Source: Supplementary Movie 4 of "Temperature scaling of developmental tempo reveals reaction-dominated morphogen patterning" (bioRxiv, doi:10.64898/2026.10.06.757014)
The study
The authors use embryos of the medaka fish (Oryzias latipes) to ask how embryonic patterning by secreted signals such as Nodal behaves when temperature changes the speed of development. They measure developmental speed, the clearance and diffusion of the signals, and germ-layer proportions.

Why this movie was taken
It is a chemical treatment experiment alongside the germ-layer measurements. Living embryos of the tbxta:Venus reporter line (also called bra:Venus) carry a fluorescent reporter for tbxta, a mesendodermal marker gene. Columns, left to right: untreated, 2 µM SB-505124, 3 µM SB-505124. SB-505124 is an inhibitor of Nodal signalling, added at Iwamatsu stage 8 and left in the medium throughout. Rows: brightfield (top), Venus fluorescence in greyscale (middle), merge with Venus in green (bottom). Each column shows several whole embryos. One image every 6 min for about 24 h; the printed clock (hours:minutes) runs from 00:00 to 23:54. Some file frames are repeats. Scale bar 500 µm according to the legend. The temperature is not stated for this movie.

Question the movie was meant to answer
How do tbxta:Venus fluorescence and embryo development compare over time between untreated embryos and embryos in each inhibitor dose?

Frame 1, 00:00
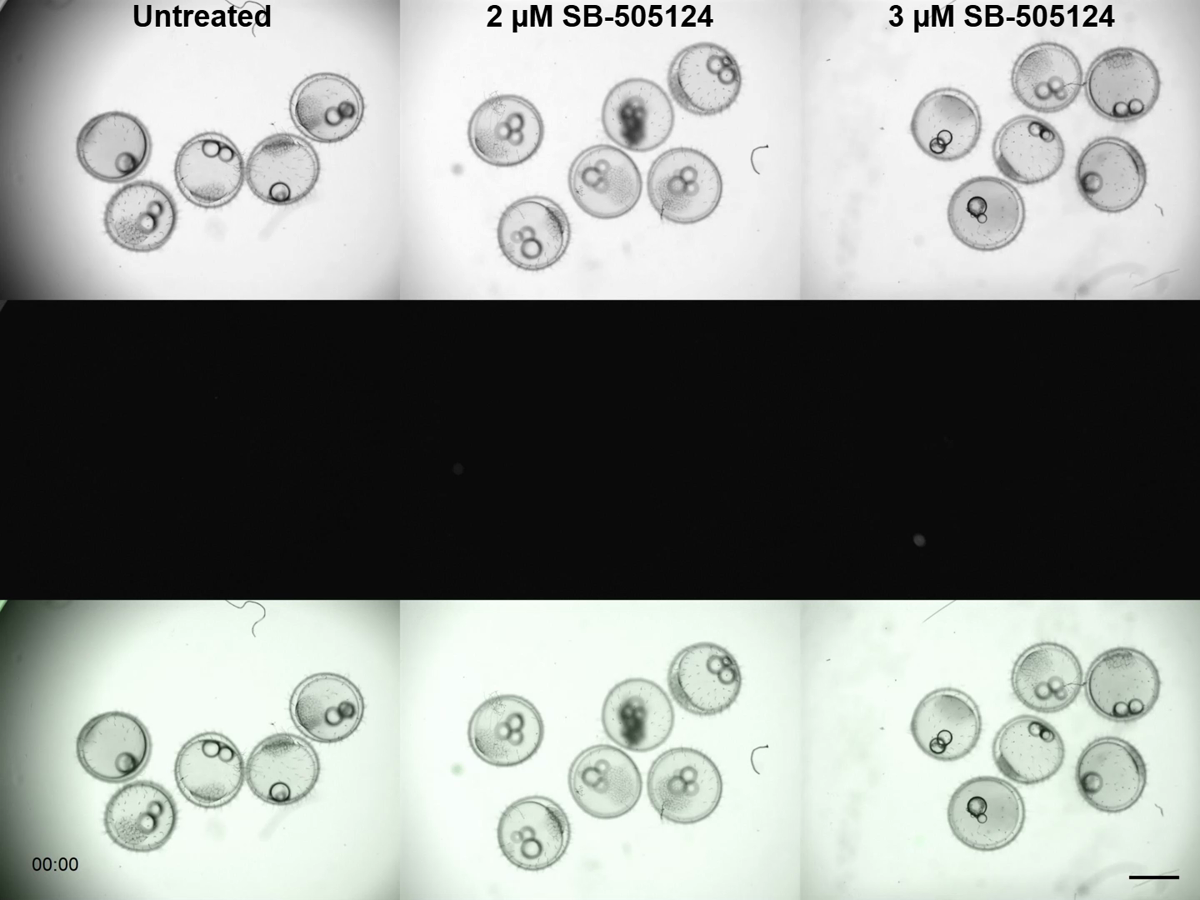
These medaka embryos are still at a pre-gastrula stage and have not switched on detectable tbxta:Venus. In each egg a cap of cells, the blastoderm, sits on a large yolk inside a hairy chorion. Where the cap can be made out, face-on or in profile, it is a grainy patch or thin crescent covering only part of the yolk, often away from the clustered oil droplets. That fits cleavage-to-blastula embryos, before epiboly spreads the cells over the yolk.

In fish generally, Nodal ligands from the blastoderm margin and the underlying yolk syncytial layer activate receptors that phosphorylate Smad2/3. This induces mesendoderm at the margin, where tbxta comes on before persisting in the notochord and tailbud. Fgf and Wnt also support tbxta, so losing Nodal need not abolish it everywhere. SB-505124 blocks the type I receptor kinases, and adding it at stage 8 should precede most of this signalling. The test is whether the reporter and the body axis still form at each dose.

All three groups are dark in Venus; the two faint spots lie outside the embryos. The groups look broadly comparable, except that one 2 µM egg holds a dark mass around its droplets and may be unhealthy.

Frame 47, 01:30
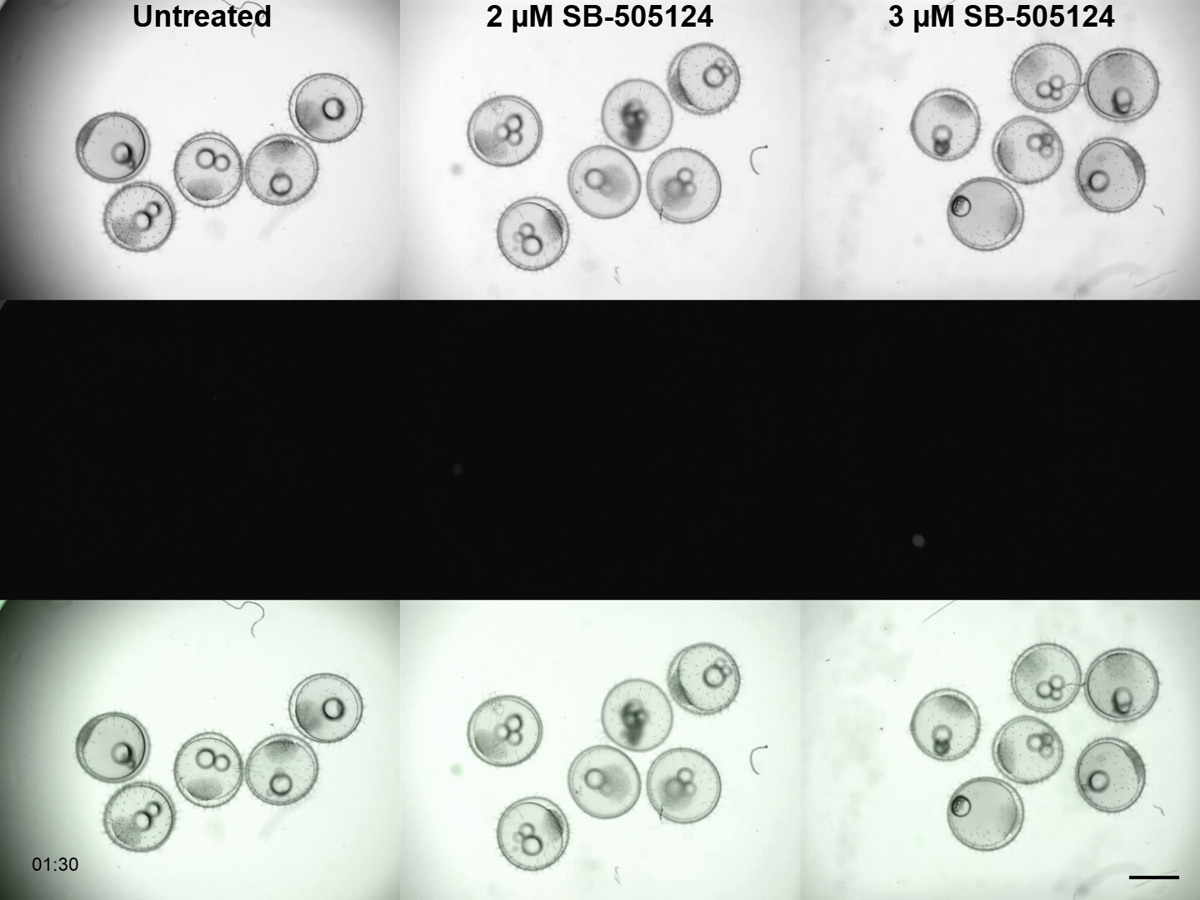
The embryos are still in the blastula period and have not yet begun clear epiboly or detectable tbxta:Venus expression. The blastoderm remains a cap on one part of the yolk at every dose. In several eggs its grain looks finer and its shadow denser, which fits continued division into smaller cells, though individual divisions cannot be resolved.

The clearest change is in the yolk. Oil droplets shift and regroup in all three groups, and some truly fuse: in the upper-right 2 µM egg, two neighbouring droplets are caught at 00:24 as one bent, bean-shaped body that has rounded into a single larger droplet by 00:30. The upper-right untreated egg also goes from a cluster to one large droplet within the first 50 minutes. Medaka droplets normally gather vegetally and coalesce, so this looks like ordinary yolk physiology, although overlap could hide small droplets in some eggs. Some eggs also turn inside the chorion: in the central 3 µM egg, cap and droplets reorient together.

Because untreated embryos are also dark, the missing Venus says nothing yet about Nodal inhibition. Comparable caps at both doses argue against gross early toxicity; the egg with the dark mass remains suspect.

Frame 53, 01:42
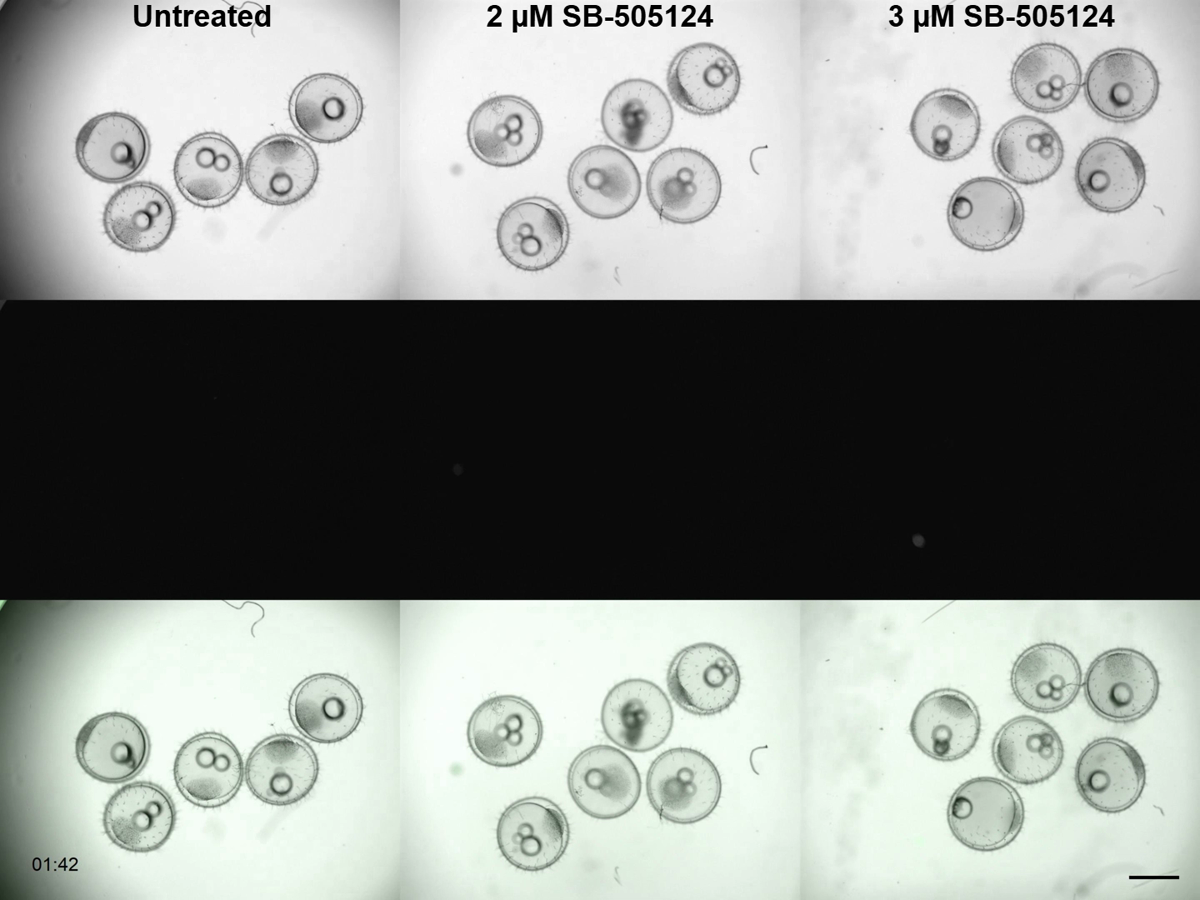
The embryos remain blastulae, and over these 12 minutes the visible activity is in the yolk and in egg orientation rather than in patterning. In the upper-right 3 µM egg, a stacked pair of oil droplets merges: at 01:30 the two share one elongated outline, and by 01:36 they are a single round droplet. That intermediate shape is what surface tension produces once two droplets touch and join, so this is fusion rather than one droplet hiding behind the other. Untreated and 2 µM eggs consolidated their droplets earlier, so the behaviour is not specific to this dose.

In the lowest 3 µM egg, the blastoderm comes into clearer profile as a crescent opposite the droplets, with a gap beneath the chorion, while the droplets shift too. The whole embryo has probably rolled in its perivitelline fluid, so the sharper crescent should not be read as epiboly.

Elsewhere the caps are unchanged, and tbxta:Venus is still undetectable in every group, so Nodal dependence remains untested.

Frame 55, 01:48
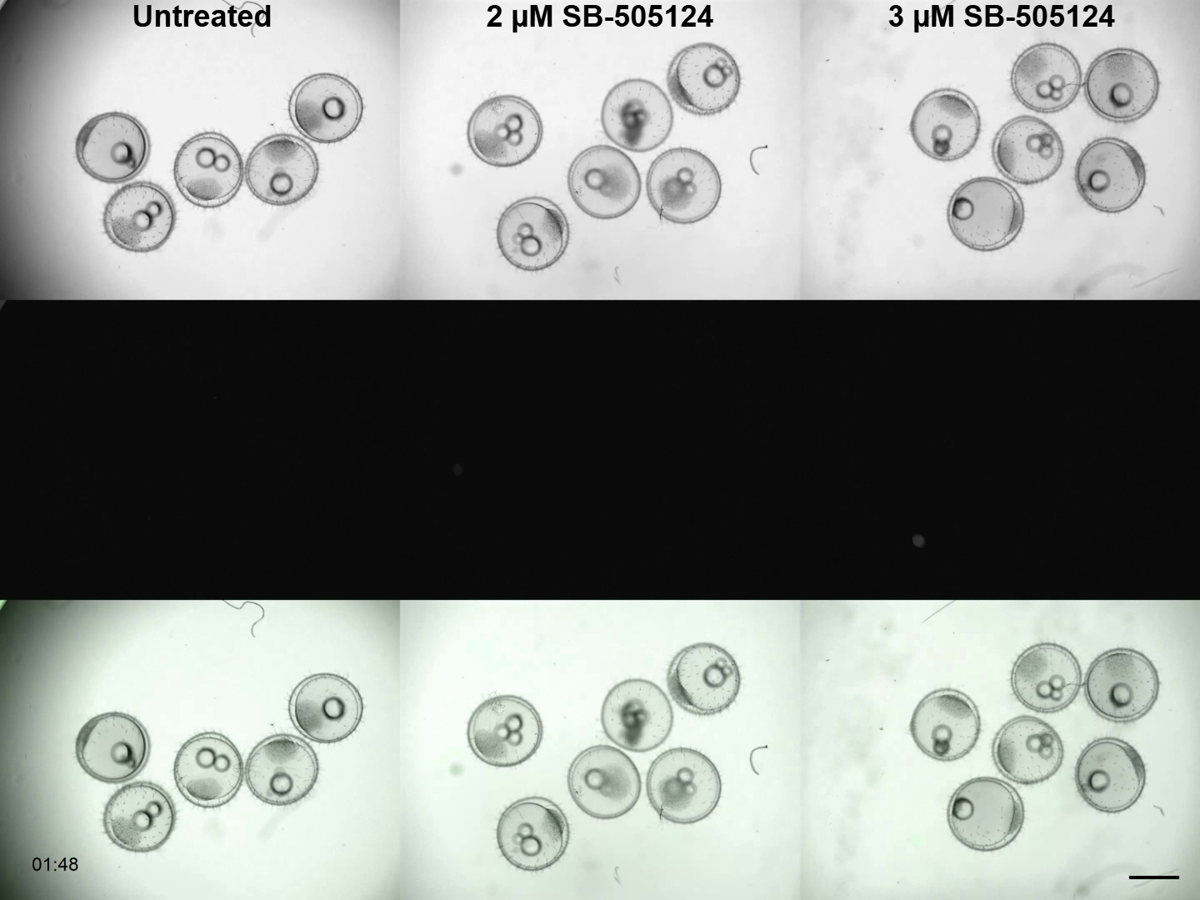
The embryos remain blastulae, and six minutes brings no visible step in patterning or morphogenesis at any dose. The blastoderms still cover about the same part of the yolk, with no advancing margin to suggest epiboly, and the oil droplets largely keep their groupings. In the lowest 2 µM egg, the grainy cap looks slightly different in profile beneath the chorion while its droplets barely move. A small tilt of the embryo is more likely than spreading of its cells.

The blastoderm cells are probably still dividing, but single divisions cannot be resolved at this magnification. tbxta:Venus remains undetectable in the untreated embryos too. Even if transcription had begun, Venus would still have to be translated, fold and accumulate before it could be seen, so a dark embryo does not exclude early Nodal signalling. The similar caps in all three groups still give no sign of a dose effect.

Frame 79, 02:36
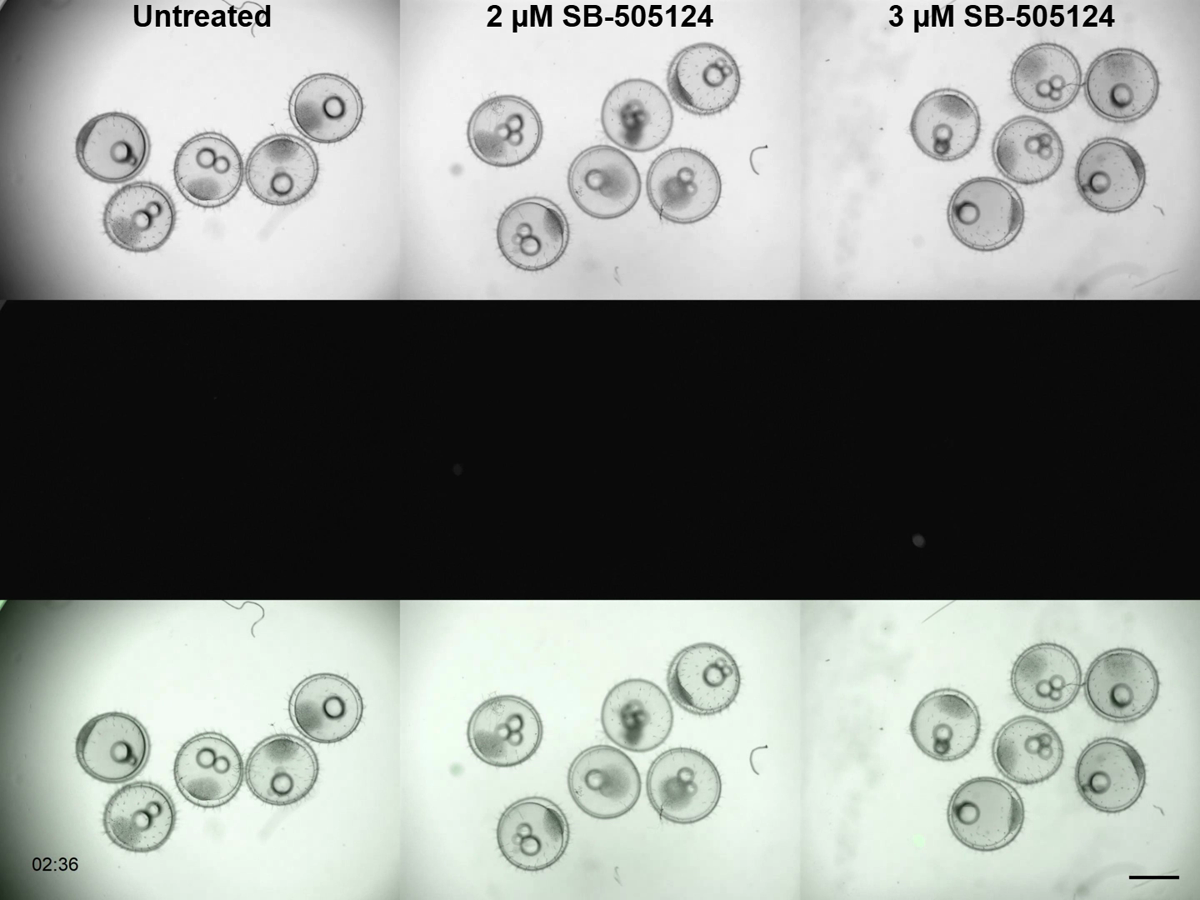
The embryos are still blastulae: over these 48 minutes no blastoderm margin clearly advances over the yolk, and tbxta:Venus stays undetectable in every group. The caps keep roughly the same extent with and without inhibitor, so neither epiboly nor a dose effect has appeared.

The small changes are mostly in the 3 µM eggs. In the lowest one, the droplet shifts slightly inward and a dark patch becomes plainer beside it from about 02:00, while the blastoderm opposite settles into a sharper profile with a flatter inner face. In its right-hand neighbour, the cap comes to look shorter and thicker as the droplet shifts slightly. Slow rolling inside the chorion probably explains much of this, although local yolk-cytoplasm movement or a change in cap shape could contribute. The dark patch may be cytoplasm or small droplets near the vegetal pole, and is not by itself a sign of toxicity.

With untreated embryos still dark, Nodal dependence remains untested.

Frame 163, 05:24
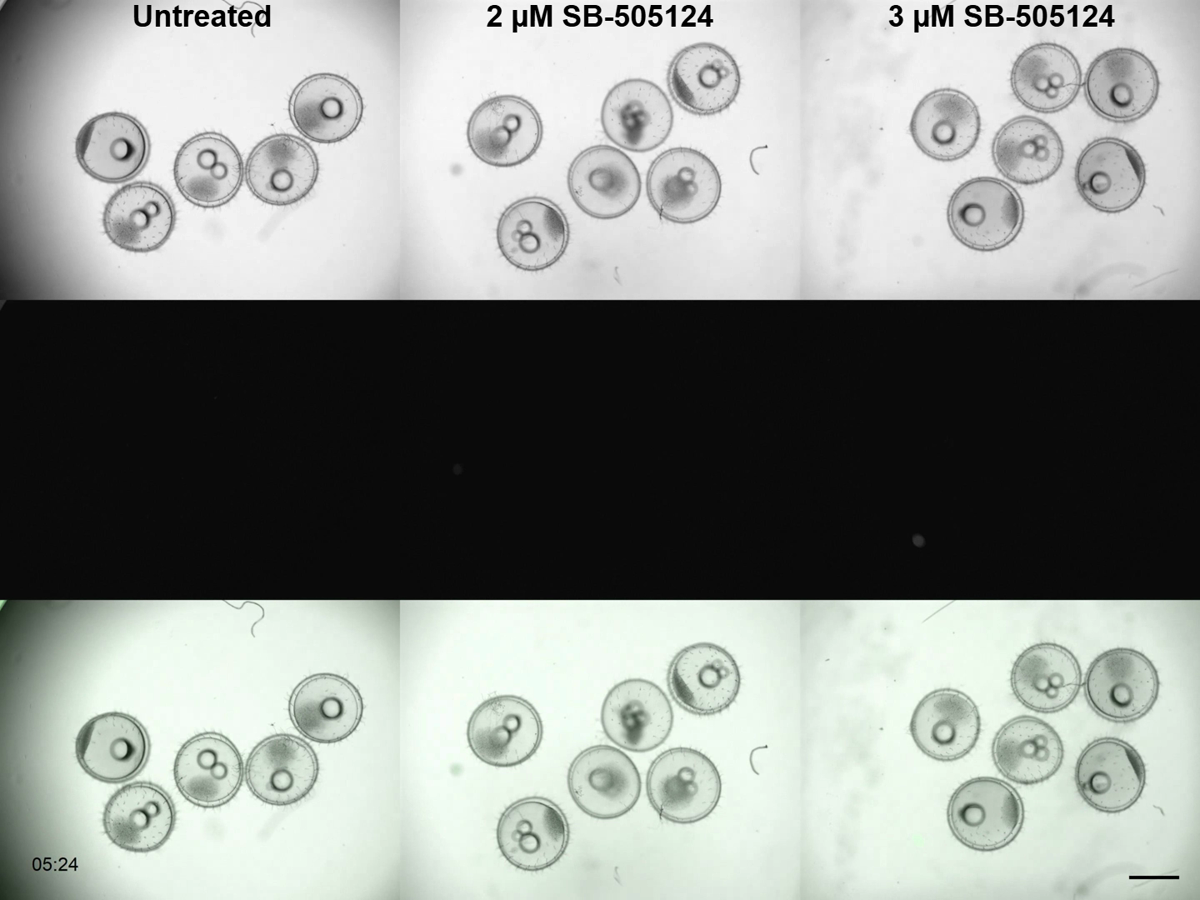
The embryos continue through the blastula period: their blastoderms keep roughly the same extent, and tbxta:Venus stays undetectable at every dose. This pace is plausible, since medaka kept near 26 °C take roughly nine hours from stage 8 to early gastrula, though the temperature here is not given.

The visible activity is again consolidation of yolk oil. In the leftmost 3 µM egg, a large droplet and its small dark companion are seen as one droplet by 03:00. The leftmost 2 µM egg ends with two droplets instead of a cluster of three, and the small dark body beside the droplet in the leftmost untreated egg is no longer distinct. Fusion is likely, but overlap remains possible; its appearance across groups points to normal yolk physiology.

Blastoderms seen in profile round up into compact lenses with flatter inner faces, plainly in the right-hand 3 µM egg but also in the leftmost untreated and upper-right 2 µM eggs. Because all groups do it, this is a normal late-blastula shape rather than a dose effect. The dark patch beside the lowest 3 µM egg's droplet persists as shading on one side; the leftmost untreated droplet has a similar dark side, so it is probably a shadow of the droplet and no sign of toxicity.

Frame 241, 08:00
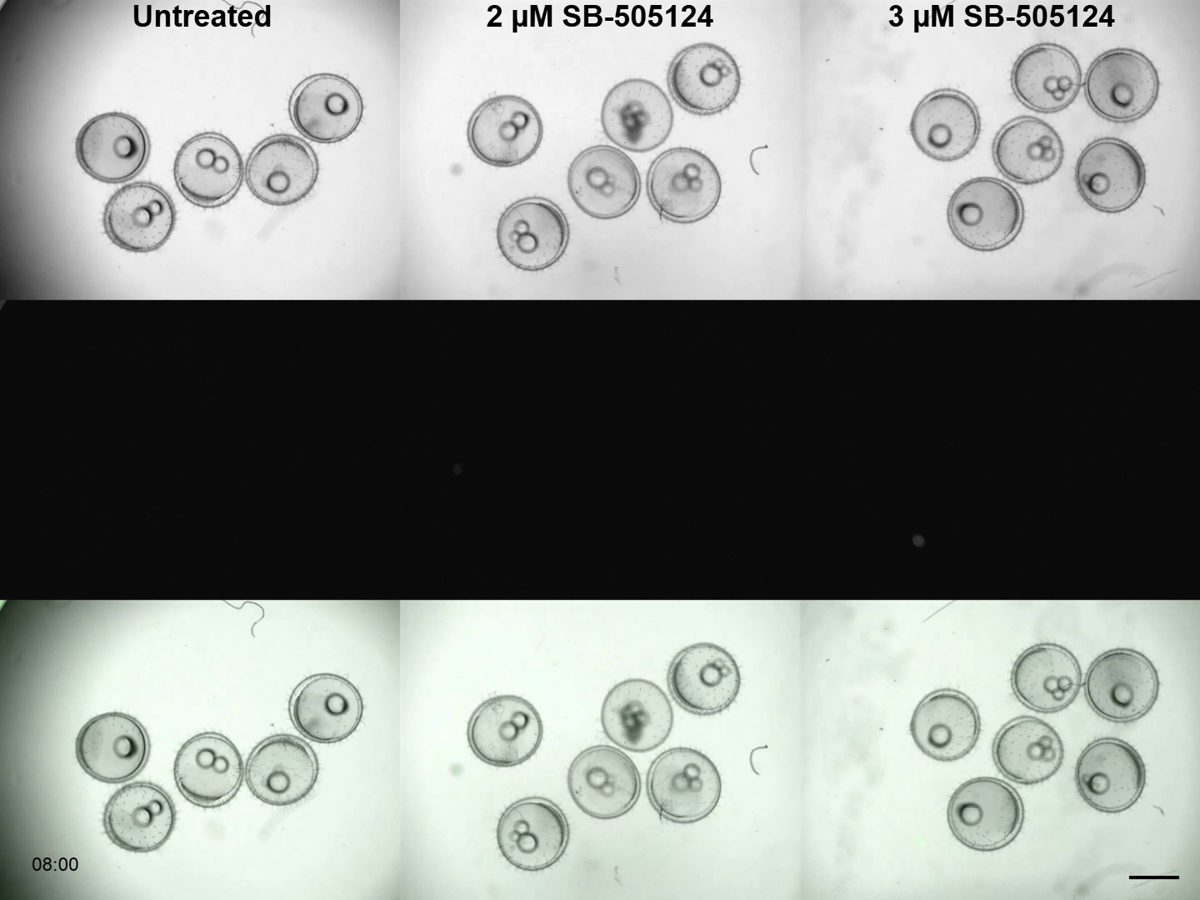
The embryos leave the compact-cap phase and begin spreading their blastoderms over the yolk, with or without inhibitor. From about 06:12 the dense caps fade and thin, at slightly different times in different eggs. By 08:00 the thick caps in the lowest 2 µM and right-hand 3 µM eggs have become longer, thinner crescents, the last still fairly dark. In the leftmost untreated egg the wedge flattens into a thin sheet whose edge advances across the yolk, covering about a third of its width by 08:00. Most oil droplets barely move meanwhile, so rolling cannot explain the shared change.

This is the onset of epiboly. In fish, deep cells intercalate into fewer layers while the enveloping layer and yolk syncytial layer spread. Zebrafish lacking Nodal signalling still undergo epiboly, so similar thinning at both doses is expected and says little about whether the drug works.

The 2 µM egg with the dark mass shows no comparable spreading and probably is not developing. tbxta:Venus remains undetectable everywhere, including untreated embryos.

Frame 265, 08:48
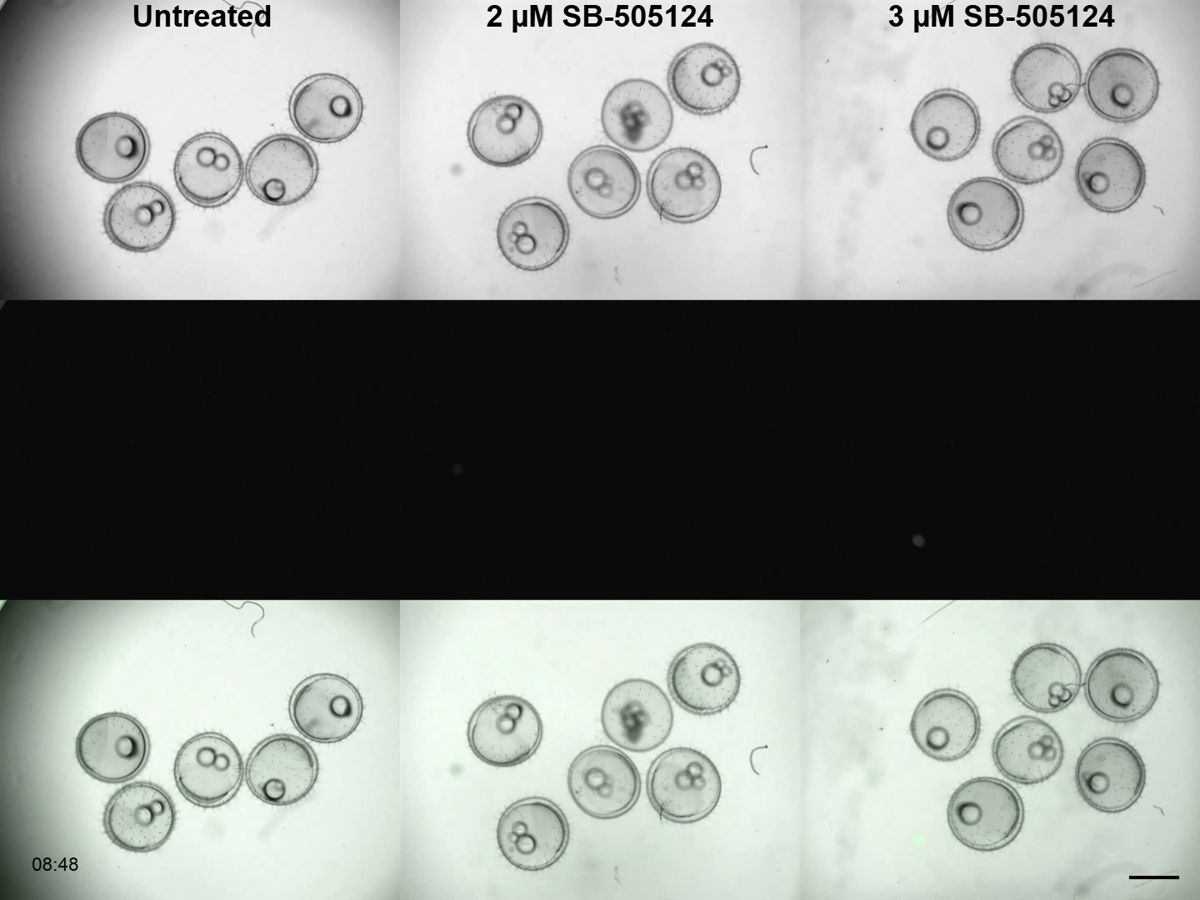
The embryos continue early epiboly, with blastoderms thinning and advancing over the yolk with or without inhibitor. The leftmost untreated egg shows it best: its droplet stays still while the margin of the thin sheet moves steadily toward it, from about a third to over two-fifths of the yolk's width in these 48 minutes. In the lowest 2 µM and right-hand 3 µM eggs, the caps now read as longer, thinner crescents, also with droplets that barely move. Eggs are viewed at different angles, so rates cannot be compared exactly, but no treated group is obviously lagging.

The most abrupt change is displacement of yolk oil. Between 08:36 and 08:48, the droplet in the lower-right untreated egg moves toward the periphery, away from its cap, and the droplet pair in the leftmost 2 µM egg also shifts; the cluster in the upper-left 3 µM egg ends closer to the edge. Whole-egg tilt is the simplest explanation. Medaka blastoderms are known to contract rhythmically from around gastrulation, which could nudge embryos like this, but six-minute sampling cannot show it.

tbxta:Venus remains undetectable even in untreated embryos, so Nodal dependence is still untested.

